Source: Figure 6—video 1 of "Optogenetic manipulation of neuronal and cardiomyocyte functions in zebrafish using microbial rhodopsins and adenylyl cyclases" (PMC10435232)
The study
The authors express light-sensitive proteins from microbes in zebrafish neurons or heart muscle cells, shine light on them, and test what this does to swimming or heartbeat.

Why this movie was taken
It tests BeGC1, a fungal rhodopsin that makes cGMP when lit, fused to EGFP and expressed in hindbrain reticulospinal V2a neurons, which are involved in locomotion. One 3-day-old larva, Tg(vsx2:GAL4FF);Tg(UAS-hsp70l:BeGC1-EGFP, myl7:mCherry), is held in agarose with the agarose around the tail cut away so that the tail is free. A small area of the hindbrain (0.30 × 0.34 mm) is lit at 520 nm, 0.4 mW/mm², for 500 ms. Single panel, greyscale, filmed with an infrared camera (67 fps at capture); brightness does not report EGFP or cGMP. A green circle drawn on the movie marks when the light is on. The printed clock runs from −2.000 to 4.733 s; light starts at time 0. No scale bar is stated.

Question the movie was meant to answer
Does the tail move or stay still around the light pulse, and if it moves, when, for how long and how far?

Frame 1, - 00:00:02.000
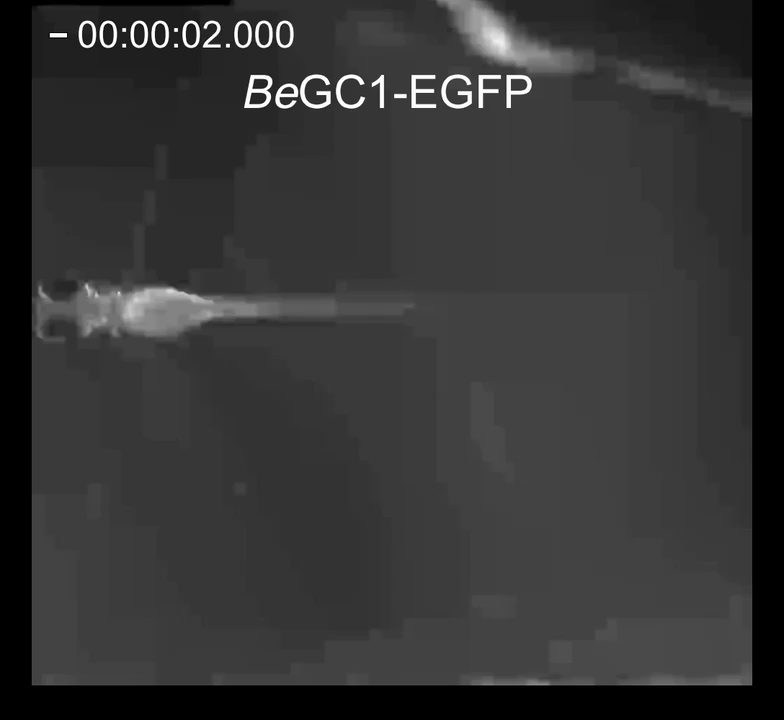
The larva's swimming circuit appears to be at rest: the freed tail lies straight in line with the body, with no bend to either side, two seconds before light. One frame cannot prove stillness, but a straight midline posture is what left and right trunk muscles give when neither side is contracting. The head, with its dark paired eyes, and the broad trunk over the yolk lead into the thin tail, whose faint tip is hard to resolve.

In zebrafish generally, hindbrain reticulospinal V2a neurons are excitatory, glutamatergic cells that send axons down the spinal cord. Their drive recruits spinal interneurons and motor neurons, and crossed inhibition makes the two sides contract alternately, so the tail beats. The tail is therefore the readout here; this infrared image shows neither the neurons nor their cGMP.

In these V2a cells, BeGC1 should convert GTP to cGMP when lit. Unlike a channelrhodopsin, it passes no depolarizing current itself, so cGMP would have to act through something downstream, possibly cyclic-nucleotide-gated channels or a cGMP-dependent kinase. The experiment asks whether that indirect route can start swimming, and a delay between light and movement would be plausible.

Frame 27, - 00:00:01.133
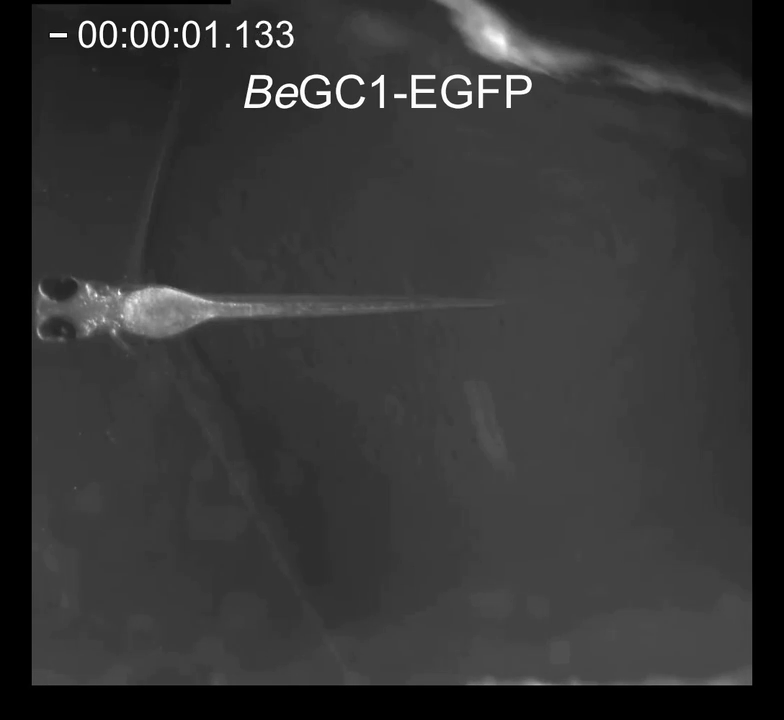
The larva's locomotor circuit stays quiet over these 0.87 s, which turns the single resting posture of the first note into a short baseline. The tail keeps the same straight midline line from the yolk to its tip, with no bend to either side. The tip looks longer only because the image has sharpened, not because the tail has extended.

Swimming bouts in zebrafish larvae commonly last a few hundred milliseconds, so one would probably have shown here, although a very brief twitch could have been missed. Reticulospinal V2a drive is therefore probably below what is needed to recruit the spinal motor circuit, though silent muscle does not prove that the neurons are silent.

Carrying BeGC1 does not by itself keep this larva swimming before the green light. That fits low cyclase activity in the dark, but 3-day-old larvae also rest for long stretches, so a longer baseline would be more telling.

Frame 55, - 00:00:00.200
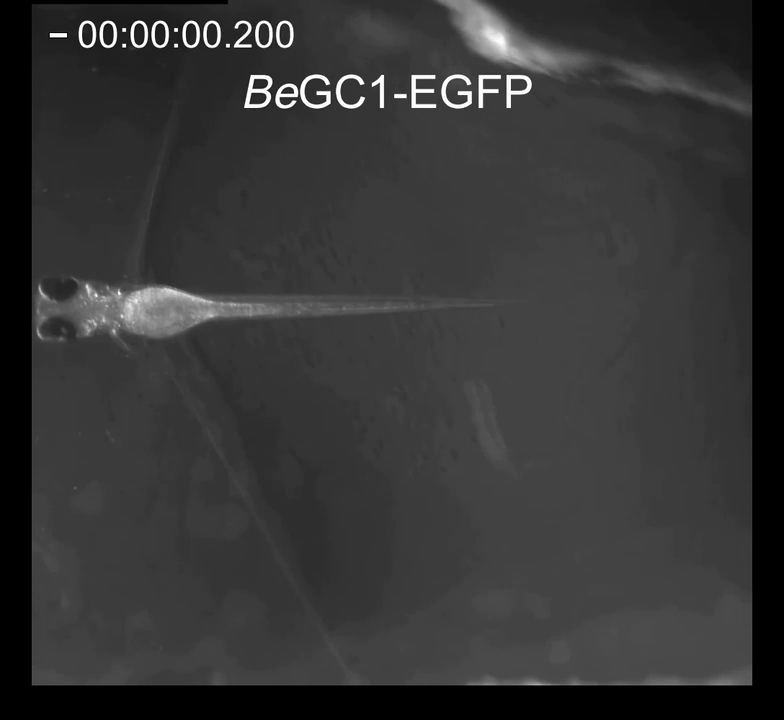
The larva's swimming circuit remains at rest through the last stretch before light. The tail holds the same straight line from yolk to tip, with no bend to either side at any moment checked, about every 0.15 s. That spacing makes an ordinary swimming bout unlikely to have slipped by, so the quiet baseline now runs to about 1.8 s, ending 0.2 s before the pulse.

The stillness also shows that the infrared light used for filming is not visibly driving movement. BeGC1 is known to absorb best in the green, so infrared should leave its cyclase largely inactive, and cGMP in the V2a neurons is probably still near its resting level. A tail beat soon after time 0 would therefore stand out from this baseline, although a single trial could not exclude a spontaneous bout or a visual response to the green light.

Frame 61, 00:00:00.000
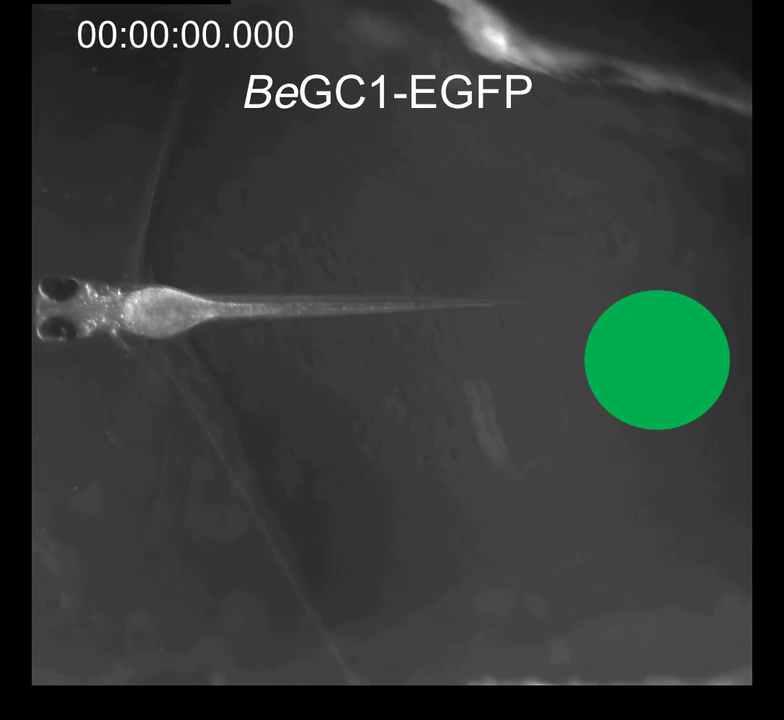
The larva's swimming circuit is still at rest as the 520 nm pulse begins: the tail keeps its straight line in every frame through the last 0.2 s and at time 0, completing a quiet baseline of 2 s. Whatever follows will not be the tail end of a bout already under way. The drawn circle only signals that the light is on; the light itself falls on the hindbrain.

In the lit V2a neurons, BeGC1's retinal should now be absorbing photons and isomerizing. In related work, this rhodopsin part switches on the attached cyclase within milliseconds to tens of milliseconds, after which cGMP must build up faster than phosphodiesterases destroy it. A straight tail at this instant is therefore expected and says nothing yet about whether the tool works. The delay to any first bend will include cGMP build-up, its unknown downstream step and spinal recruitment.

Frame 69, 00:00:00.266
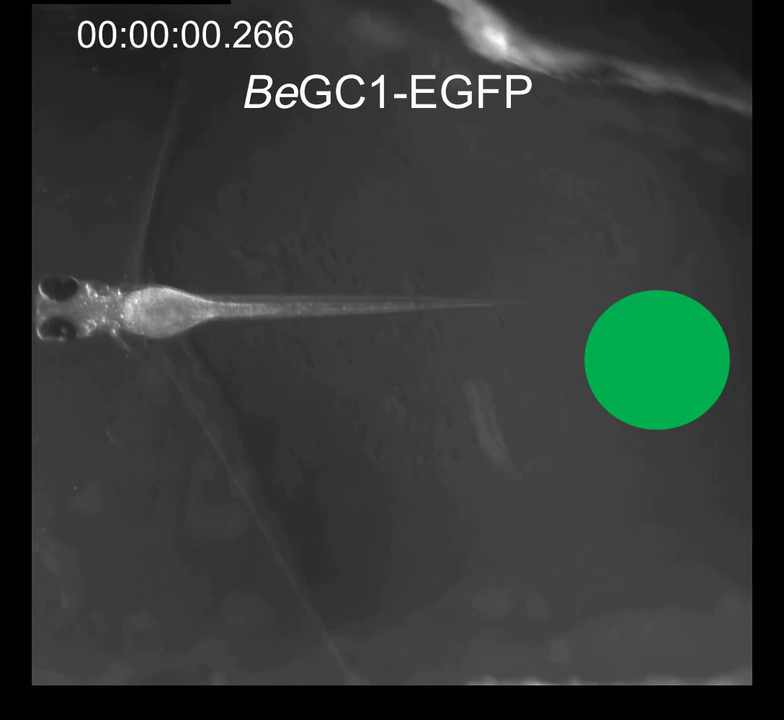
The larva's swimming circuit has not responded in the first 0.27 s of green light, just over half of the pulse. The tail stays straight from yolk to tip at every moment checked, 33 to 67 ms apart, so a sustained bout has not begun, though a very small twitch of the faint tip could be missed.

This weakens the idea of a fast, direct excitation. In other zebrafish work, channelrhodopsin currents in hindbrain V2a neurons can start swimming within tens of milliseconds. It does not argue against BeGC1: the cyclase is probably active by now and cGMP rising in the lit cells, but cGMP, or whatever it acts on, may not yet have brought them to the firing level needed to recruit the spinal circuit.

The larva also shows no rapid startle to the light. Slower responses through the eyes or deep-brain opsins remain possible, so a later bout would need comparison with siblings lacking BeGC1.

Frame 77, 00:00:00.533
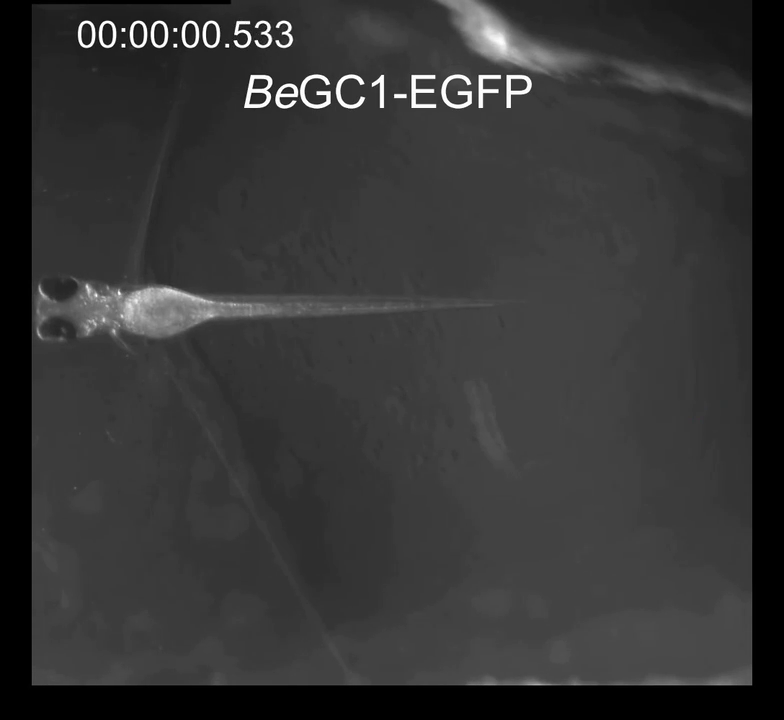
The larva's swimming circuit has stayed silent through the whole 500 ms pulse. The tail lies straight from yolk to tip at every moment checked, 33 to 67 ms apart, and is still straight at 0.533 s, by when the light is off. Any response must therefore come at least half a second after light onset, far slower than the channelrhodopsin case.

The biology now enters a different phase. Without photons, BeGC1's cyclase should shut down as its rhodopsin relaxes, but not at once: in oocyte membranes its activity fades with a time constant of about 0.32 s (PMC4569695). The lit V2a neurons are therefore probably still making some cGMP at this moment and for several tenths of a second more. The cGMP already made can outlast that until phosphodiesterases break it down, and a kinase's effects could last longer still. A late bout driven by this route thus remains possible, as does simple failure to reach firing threshold. From here, a bout could also be a response to the light going off, which larvae can sense.

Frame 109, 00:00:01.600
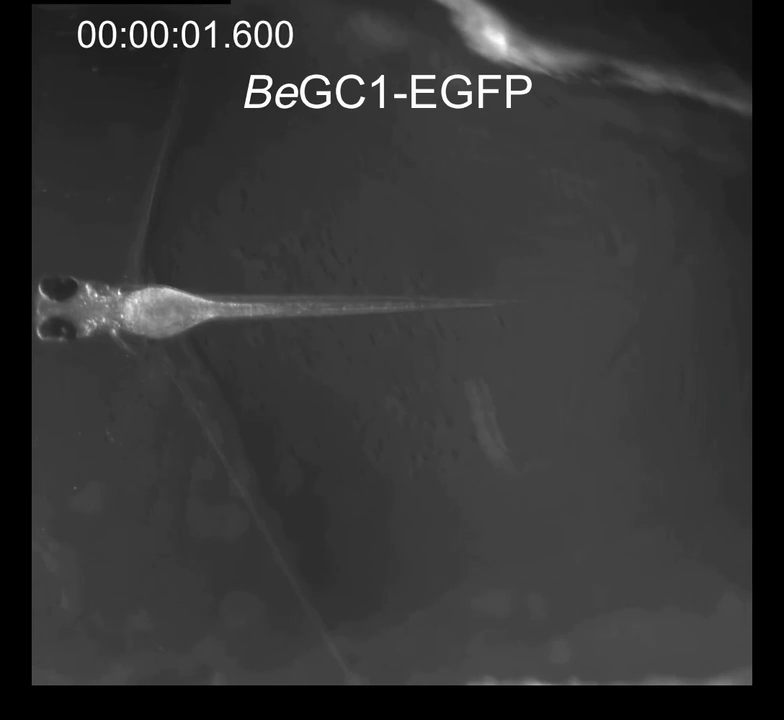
The larva's swimming circuit stays silent for about 1.1 s after the green light ends: the tail keeps its straight line from yolk to tip in every frame, 33 ms apart, so neither a bout nor a brief twitch of visible size has occurred. The visible pectoral fin also holds its position beside the yolk.

This makes an ordinary startle to light-off less likely, since in older larvae such dark responses usually begin within about a second. It does not yet count against a delayed cGMP effect. In another study of 3-day-old larvae, a Gq-coupled rhodopsin in these V2a neurons took about 3 s to start tail movements, whereas a channelrhodopsin took about 0.06 s (PMC10435233), so a chemical route can be slow. BeGC1's cyclase has probably switched off by now and phosphodiesterases are probably lowering any cGMP it made, but a slow downstream step could still be building. The still tail cannot separate that from too small a rise in cGMP, or from V2a neurons with little machinery to turn cGMP into firing.

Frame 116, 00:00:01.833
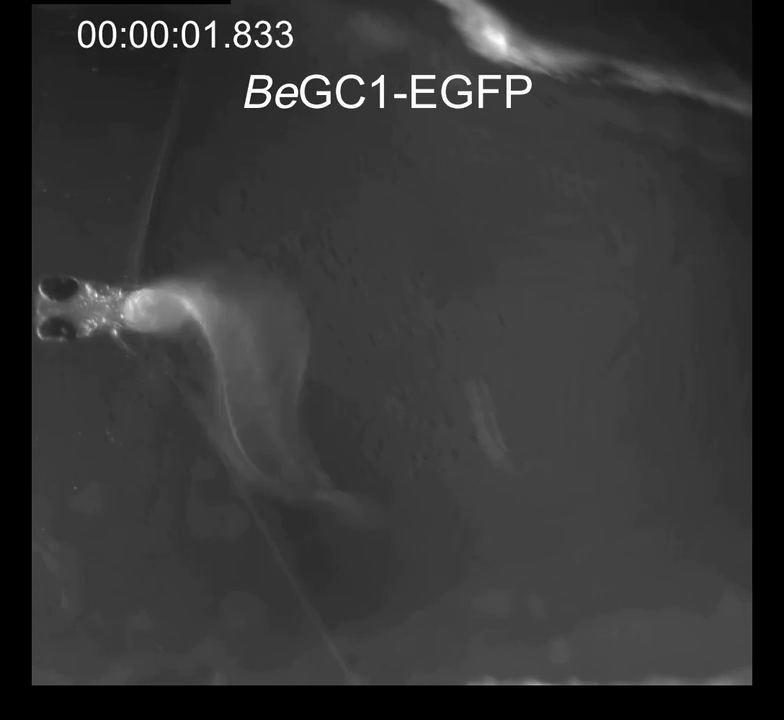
The larva's swimming circuit has now fired abruptly: between 1.800 and 1.833 s the trunk muscles go from rest to a powerful bend toward the side of the visible pectoral fin. The body turns steeply just behind the yolk, while the tail's end trails back in an S, from water drag, a travelling muscle wave or both. The blur shows how fast it sweeps; the agarose holds the head still.

Movement thus begins about 1.8 s after light onset and 1.3 s after light-off. Such a delay fits a slow chemical route, in which cGMP or a downstream effect in V2a neurons outlasts the light and gradually lifts them to threshold. The sudden, strong bend suggests that the spinal circuit was recruited all at once, not that muscle tension crept up.

Still, one late bend could be spontaneous or a delayed light-off response, and one bend is not yet rhythmic swimming.

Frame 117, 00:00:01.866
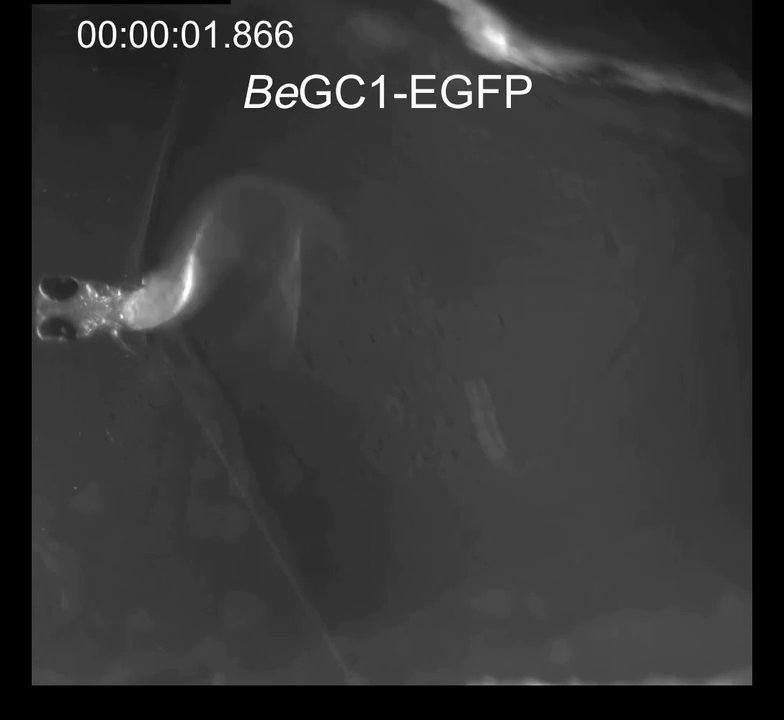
The larva's spinal circuit has now switched sides: within 33 ms the trunk swings from its bend toward the fin side to a strong bend the other way, just behind the yolk. Passive recoil would probably only straighten the body, so muscles on the second side have almost certainly contracted. This alternation is what ipsilateral V2a excitation and crossed inhibition are known to produce, and it makes a single twitch unlikely.

Farther back, the tail arches over and turns back toward the fin side. The first bend may therefore have travelled tailward as the new one formed, as in forward swimming, though water drag could also make the end trail. The half-cycle is about 33 ms or shorter; a faster beat could have reversed unseen between these frames.

The delayed drive has thus engaged the left-right circuit, but its pattern cannot distinguish cGMP-triggered V2a firing from a spontaneous or sensory bout. Such wide bends could also be vigorous struggling.

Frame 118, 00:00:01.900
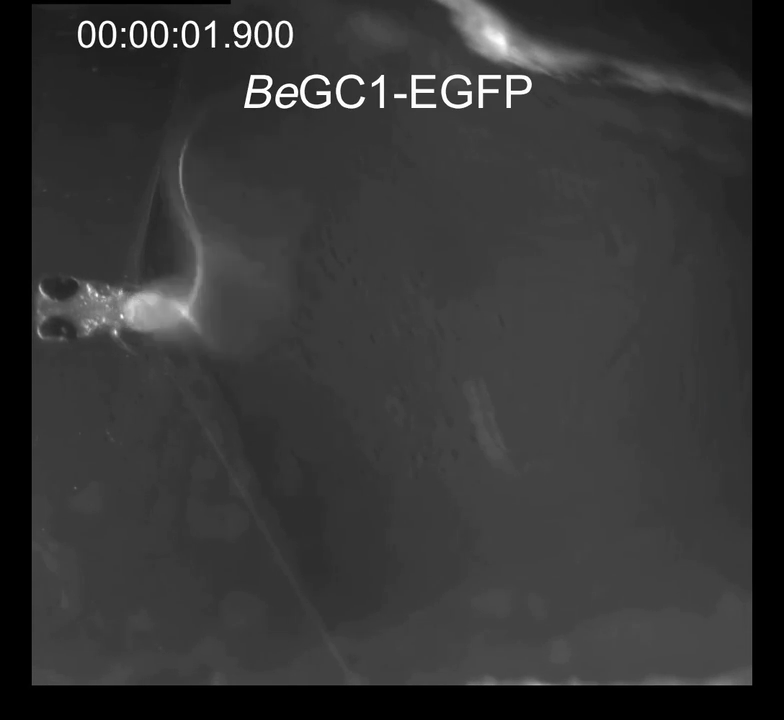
The larva's bout continues, now lasting at least 67 ms, and its front trunk seems to be starting the next reversal while the tail still carries the second bend. The rear of the yolk has swung back from its tilt and a short streak behind it points toward the fin side, yet the tail stands almost at right angles to the body on the opposite side, its end curving in a shallow S. The blur behind the yolk could overlay two positions within one exposure, so this third half-cycle is tentative.

If the reversal does begin at the front, it favours swimming over the struggling I raised: in zebrafish, swimming contractions run head to tail, whereas struggling waves run tail to head. Descending V2a excitation is known to feed such a wave, but drag on a whipping tail could also make its end lag. Vigorous alternation so long after light-off probably means the spinal circuit is sustaining the rhythm; it does not reveal whether cGMP started it.

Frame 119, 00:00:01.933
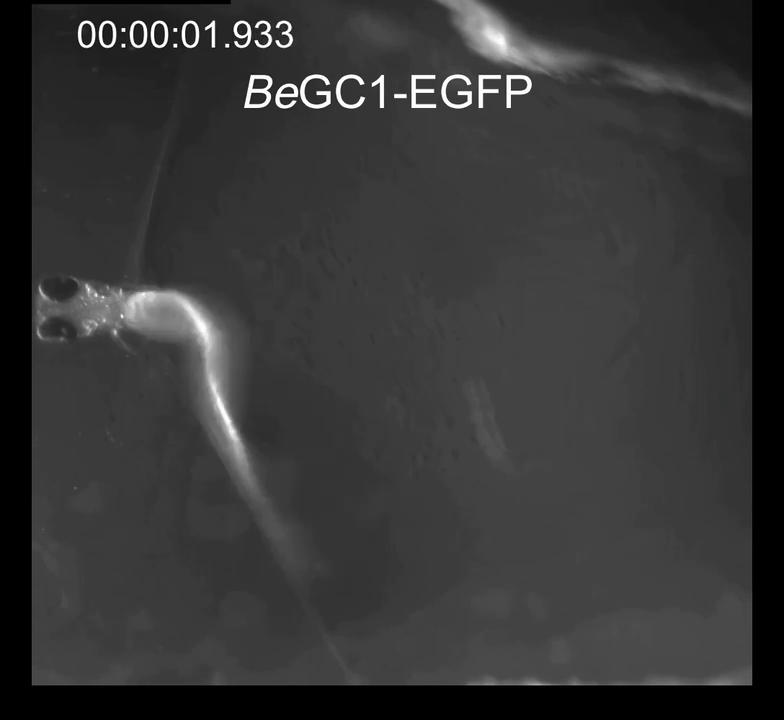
The larva's spinal circuit has now completed a full left-right-left alternation: the trunk is bent strongly back toward the fin side, just behind the yolk, and this time the tail has followed. That confirms the third half-cycle I called tentative. The rear trunk had begun turning at 1.900 s while the tail still lagged on the other side, so the order supports a head-to-tail swimming wave, although drag could add to the lag.

The two fin-side bends are about 0.1 s apart, suggesting roughly 10 beats per second. Larval swimming is commonly faster, so either beats are being missed between frames or this is a slow, high-amplitude bout, and struggling is not fully excluded. The tail now lies along the cut agarose edge, which may limit how far it can swing.

Crossed inhibition probably silences each side's motor neurons in turn while V2a excitation keeps driving the rhythm. The bout has lasted at least 100 ms, too organised for an isolated muscle twitch.

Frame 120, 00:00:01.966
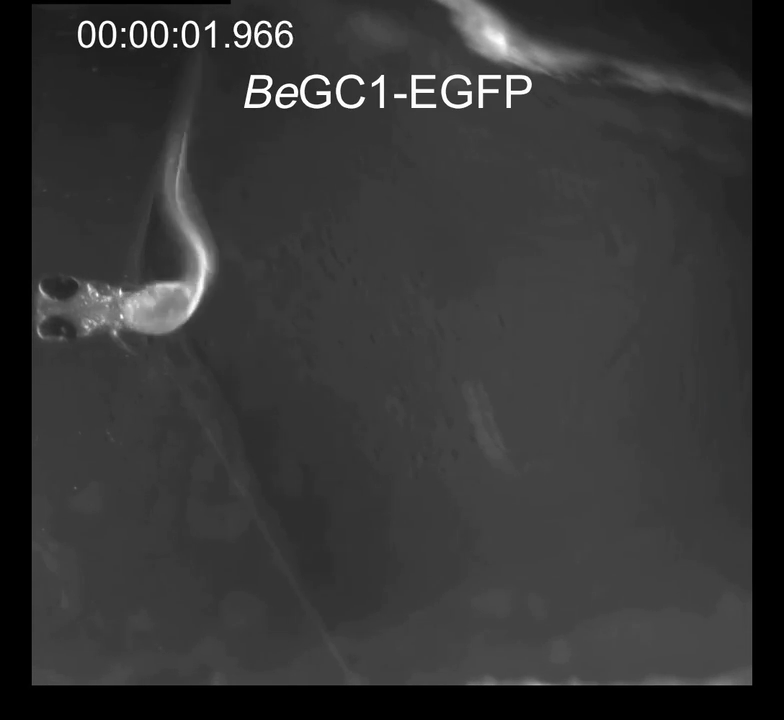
The larva's spinal circuit has switched sides again, making a fourth half-cycle: within 33 ms the trunk swings from its fin-side bend to one of about 90° the opposite way, just behind the yolk. The bend is about as strong as the earlier ones, so motor drive shows no sign of fading at least 133 ms into the bout.

Beyond the main bend the trunk curves slightly back the other way, giving the body an S. That fits neighbouring segments contracting out of phase as a wave runs tailward, though drag on a fast-moving tail could produce the same shape. The far tail now meets the cut agarose edge on this side too, so the gel may be limiting both swings.

Bends to each side now recur about 0.1 s apart, but I should qualify my 10 beats per second: at this frame spacing, a 20 Hz beat would repeat identically. Spinal excitation and crossed inhibition are probably sustaining this rhythm; whether lingering cGMP in the V2a neurons still contributes cannot be seen.

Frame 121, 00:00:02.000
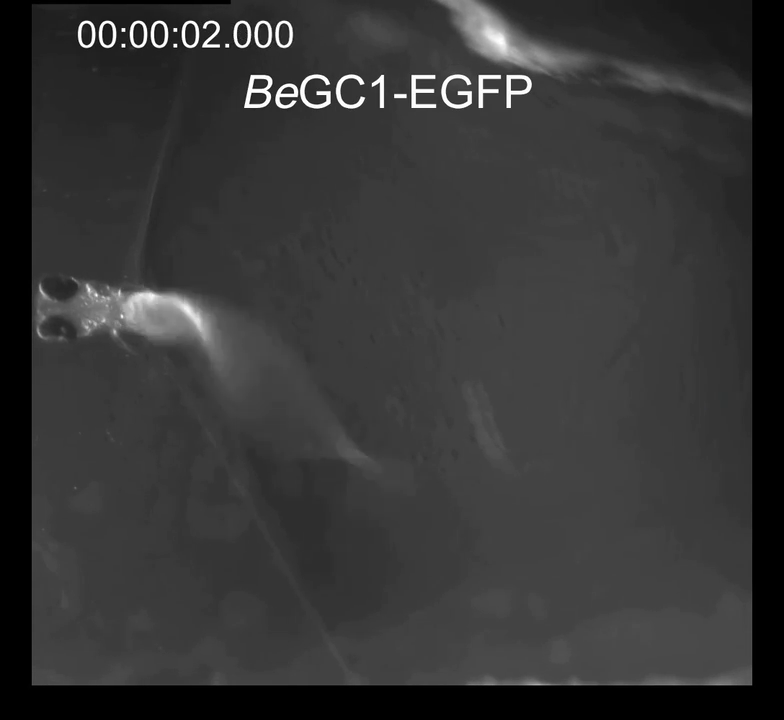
The larva's spinal circuit has switched sides once more, starting a fifth half-cycle: the trunk just behind the yolk now curves toward the fin side, and the tail has crossed the midline after it. The tail is smeared over a wide arc, so it is still moving fast. The bend is shallower than at 1.933 s, but that probably reflects a body caught mid-stroke rather than weaker motor drive. The rear body flares back outward, giving a slight S that fits a tailward wave or drag.

This stroke is further along than the comparable one 0.1 s earlier, at 1.900 s, when the tail still lagged on the opposite side. The rhythm therefore does not repeat exactly every 0.1 s, so neither my 10 nor my 20 Hz figure is exact; beats may be quickening or varying.

Alternation has now lasted at least 167 ms, well within an ordinary bout, so duration alone does not yet point to prolonged cGMP-dependent V2a drive.

